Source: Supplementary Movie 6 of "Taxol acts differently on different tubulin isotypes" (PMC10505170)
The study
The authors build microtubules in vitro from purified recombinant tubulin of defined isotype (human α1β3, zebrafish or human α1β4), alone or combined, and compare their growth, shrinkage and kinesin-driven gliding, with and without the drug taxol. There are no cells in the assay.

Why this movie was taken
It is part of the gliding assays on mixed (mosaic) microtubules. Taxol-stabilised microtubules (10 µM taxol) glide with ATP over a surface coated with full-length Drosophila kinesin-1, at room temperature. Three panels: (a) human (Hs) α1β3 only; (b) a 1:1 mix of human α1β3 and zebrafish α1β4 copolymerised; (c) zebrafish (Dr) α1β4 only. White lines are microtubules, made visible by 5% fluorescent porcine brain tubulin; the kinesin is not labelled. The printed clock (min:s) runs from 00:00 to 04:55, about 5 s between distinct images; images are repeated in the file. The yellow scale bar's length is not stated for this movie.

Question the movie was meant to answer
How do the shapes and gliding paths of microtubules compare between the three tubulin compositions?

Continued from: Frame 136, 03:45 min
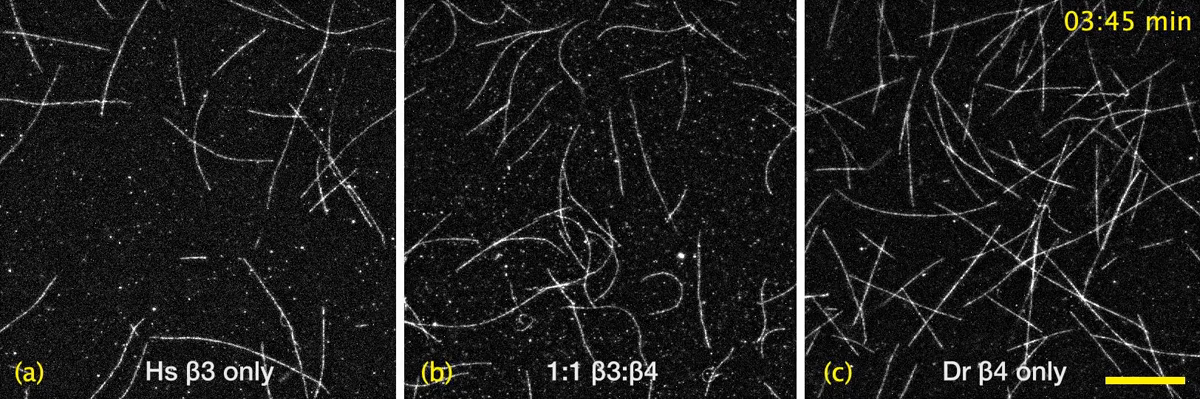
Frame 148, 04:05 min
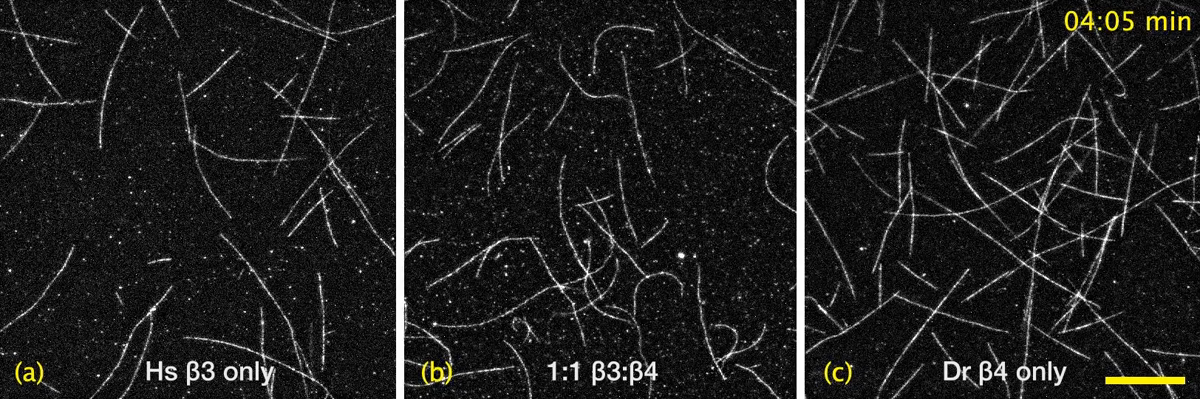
Kinesin now frees the kinked α1β4 microtubule. Its S-shaped kink shrinks to a smooth bend by 03:55 as the front glides out of the dense overlap, so the resistance was temporary and the lattice recovered its shape. The α1β4 filament rounding a tight corner also clears it: its rippled rear is fed in steadily, its front runs straight away at a sharp angle, and only a hooked tail remains at 04:05. That hook is a bend imposed at the snag, not a curling front. A further α1β4 filament extends its front along a shallow arc, so gentle curving occurs without mixing isotypes.

Two mosaic fronts turn more strongly: one arched filament's leading end swings round into a hook, and a nearby front that was heading one way swings to run almost across its old course. Both veer to the same side of their direction of travel, as a twisted or asymmetric mixed lattice might produce, but two cases could be chance. The open C relaxes into an arch instead of closing, so any bias is weak enough to be overridden, probably by motor contacts. The small ring loosens into an open curl. Long α1β3 microtubules keep advancing along smooth bows.

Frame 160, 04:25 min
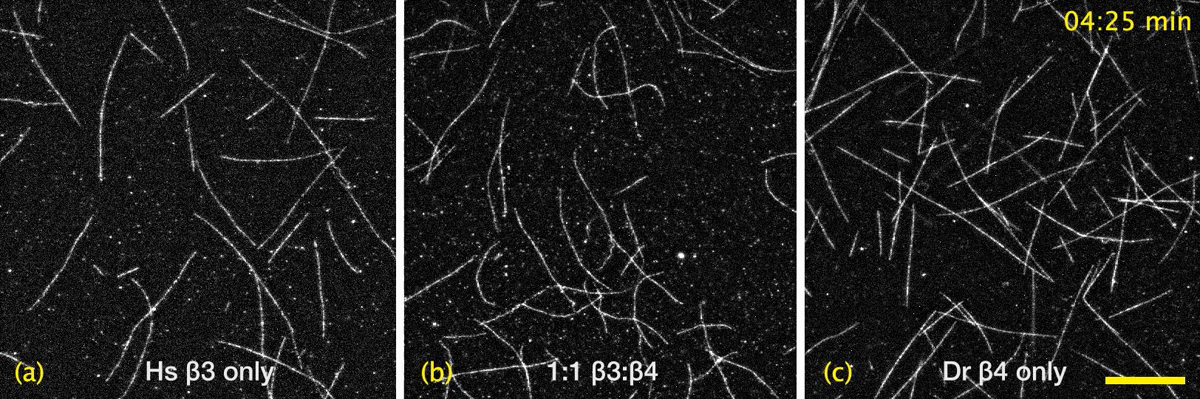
Kinesin keeps turning the mosaic fronts, and now one front reverses its turn. The wavy mosaic near the top of the field, whose front had swung to one side by 04:05, veers to the opposite side by 04:25, so its shaft lies in an S. One filament steering both ways argues against a lattice bend that always points the same way. A tall inverted U crosses it, but this is partly overlap: an arched filament forms one leg and a nearly straight filament sliding past forms the other. A new C-shaped mosaic beside the crowded cluster still shows that strong bending recurs in this population, while the long-lived small ring unwinds and is no longer seen there by 04:25.

An α1β4 microtubule straightens steadily as its bent tail is drawn through the curve, so that bend was not built into its lattice. Another feeds through a sharp corner that stays fixed, probably set by a local snag or one abrupt redirection. A tiny curl remains at a nearby crossing after a steep shaft separates from it, perhaps a broken, pinned end. Most other α1β4 filaments run straight, and long α1β3 microtubules keep to shallow bows.

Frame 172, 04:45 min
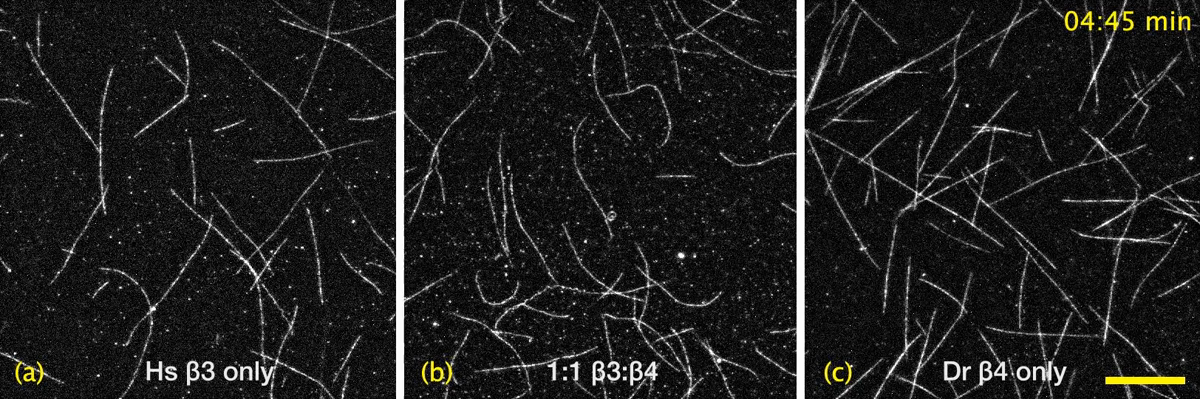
Kinesin keeps sliding all three populations, and separating filaments now clarify which bends belong to one microtubule. In the mosaics, the inverted U and its wavy neighbour come apart, leaving a steep filament next to an arched one whose end hooks downward, so the loop was indeed partly overlap. The C-shaped mosaic beside the crowded cluster becomes an open U: its front keeps turning the same way, while the older part of the bend stays put and the tail follows through it. Twenty seconds of turning one way favours biased steering by the tip there. A curved mosaic at the edge, however, flattens to a shallow bow as it enters the field, so such bending isn't universal. A faint short filament in the crowded cluster, distinct from the earlier small ring, winds into a tight ring by 04:35, in line with a long filament that slides across it.

Among α1β4 filaments, the sharp-cornered one clears its bend and continues straight, probably because that corner marked only its route. A faint filament appears at 04:30 and glides steadily, perhaps newly captured from solution. Long α1β3 microtubules keep their shallow paths, while their former curl opens into an arch.

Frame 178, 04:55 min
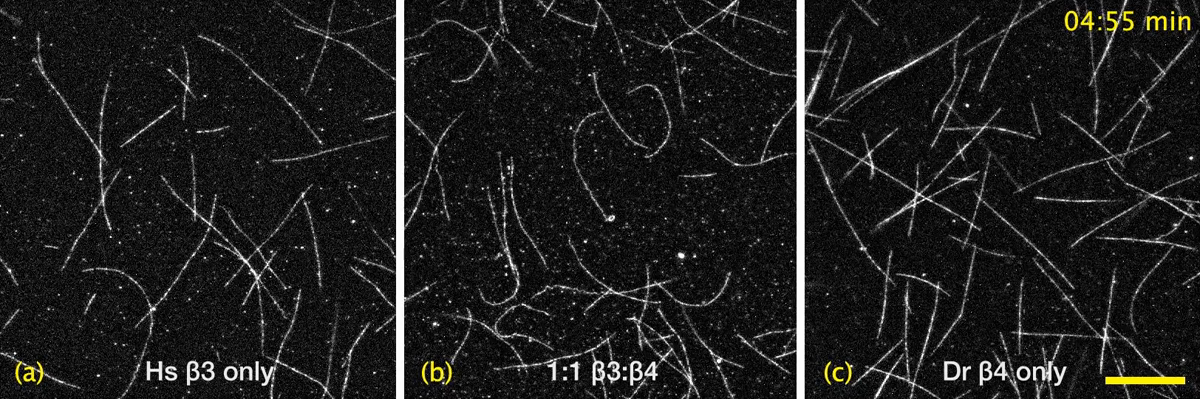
Kinesin is still sliding all three populations at the end, and the strongest continuing turns are in the mosaics. The arched mosaic's front curls further round by 04:55 while its tail follows the earlier arch, so the tip is steering and the shaft follows. Another mosaic's front bends over as its tail is drawn up to the new small ring. These two turn clockwise, but the U beside the crowded cluster turned counterclockwise, as the arched mosaic itself had done a minute earlier. That argues against one fixed handedness, unlike the same-sided twist I suggested.

An apparently bent α1β3 microtubule separates into a straight filament and its neighbours, so that corner was overlap. Most α1β4 filaments stay straight, and two overlapping ones slide apart, as independent polarities allow.

Over the whole movie, mosaics are typically about twice as curved as α1β3 and nearly three times as curved as α1β4, and they glide at speeds spread between the two. A mixed-lattice curvature bias is plausible but unproven, because many curls reversed and occasional pure filaments curled too.

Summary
Surface-anchored kinesin-1 uses ATP to push taxol-stabilised microtubules lengthwise. The leading tip finds new motors and the shaft follows in its track, so most bends stay fixed on the surface and record the route. Gliding continued from 00:00 to 04:55 at steady but different speeds: zebrafish α1β4 ran about 1.6 times as fast as human α1β3, and mosaics were spread between them.

Human α1β3 microtubules mostly kept to shallow bows, and α1β4 microtubules mostly ran straight across one another. Mosaic fronts repeatedly swept into hooks and arcs: one closed into a ring at 01:30 and ran out of it by 01:45, another curled into a C by 03:45, and strong turns continued at 04:55.

Force also bent pure filaments. α1β4 microtubules buckled into zigzags around 01:45 and 02:45, probably where a front was held while motors pushed from behind. The second one was then fed round a fixed spot and had left it by 03:40. A small α1β3 curl and a faint α1β4 coil repeatedly wound and loosened. Several α1β4 filaments also sharpened from a blur, probably landing from solution onto the motors.

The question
The movie answers it largely. Mosaic microtubules bend more strongly and glide along more curved paths than either pure population; their typical local curvature is about twice that of α1β3 and nearly three times that of α1β4. 02:30, 03:45 and 04:55 show this best. At 01:15 the contrast is weaker, because many mosaics are only wavy or nearly straight. Curling is not exclusive to mosaics, as the α1β4 coil at 00:00 and the α1β3 ring at 01:15 show.

The cause remains open. Some mosaic fronts kept turning one way for 20 s or more, which favours biased tip steering, but the bends behind them stayed on the surface, and one front that circled then ran straight. There is one field per composition, the same filaments recur in many frames, and the mixture combines species as well as isotypes.

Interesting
1. Within the mosaic panel, filaments gliding at α1β3-like speed are about as straight as pure α1β3, while those at intermediate speed are two to three times more curved. Speed may report how well mixed a filament is, and mixing itself may cause the bending, all on one motor surface. Moderate confidence, since few independent filaments carry the trend. Test: label the isotypes in different colours and plot curvature against composition for each filament, with a same-species mixture.

2. One mosaic front turned counterclockwise before 04:05 and clockwise after 04:20. Kinesin-1 follows single protofilaments, so supertwisted microtubules rotate as they glide (PMC4569553); a built-in bend would then point to alternating sides. Shallow turns in all three populations lean counterclockwise as displayed, so that lean is not a mosaic property. Low confidence. Test: track rotation with speckles or quantum dots while measuring tip steering, varying taxol and using a taxol-free stabiliser.

3. Zigzagged α1β4 microtubules clear tight corners without an obvious break. In another gliding assay over 95% of breaks followed pinning of the tip (PMC9719553), so this recovery is notable. α1β4 also kinks in 500 nM taxol without motors and relaxes on washout in the same study, so some ripples may be lattice kinks instead of buckles. Moderate confidence in recovery, low that no damage occurs. Test: label tubulin incorporation at former bends, and look for ripples on α1β4 without ATP.

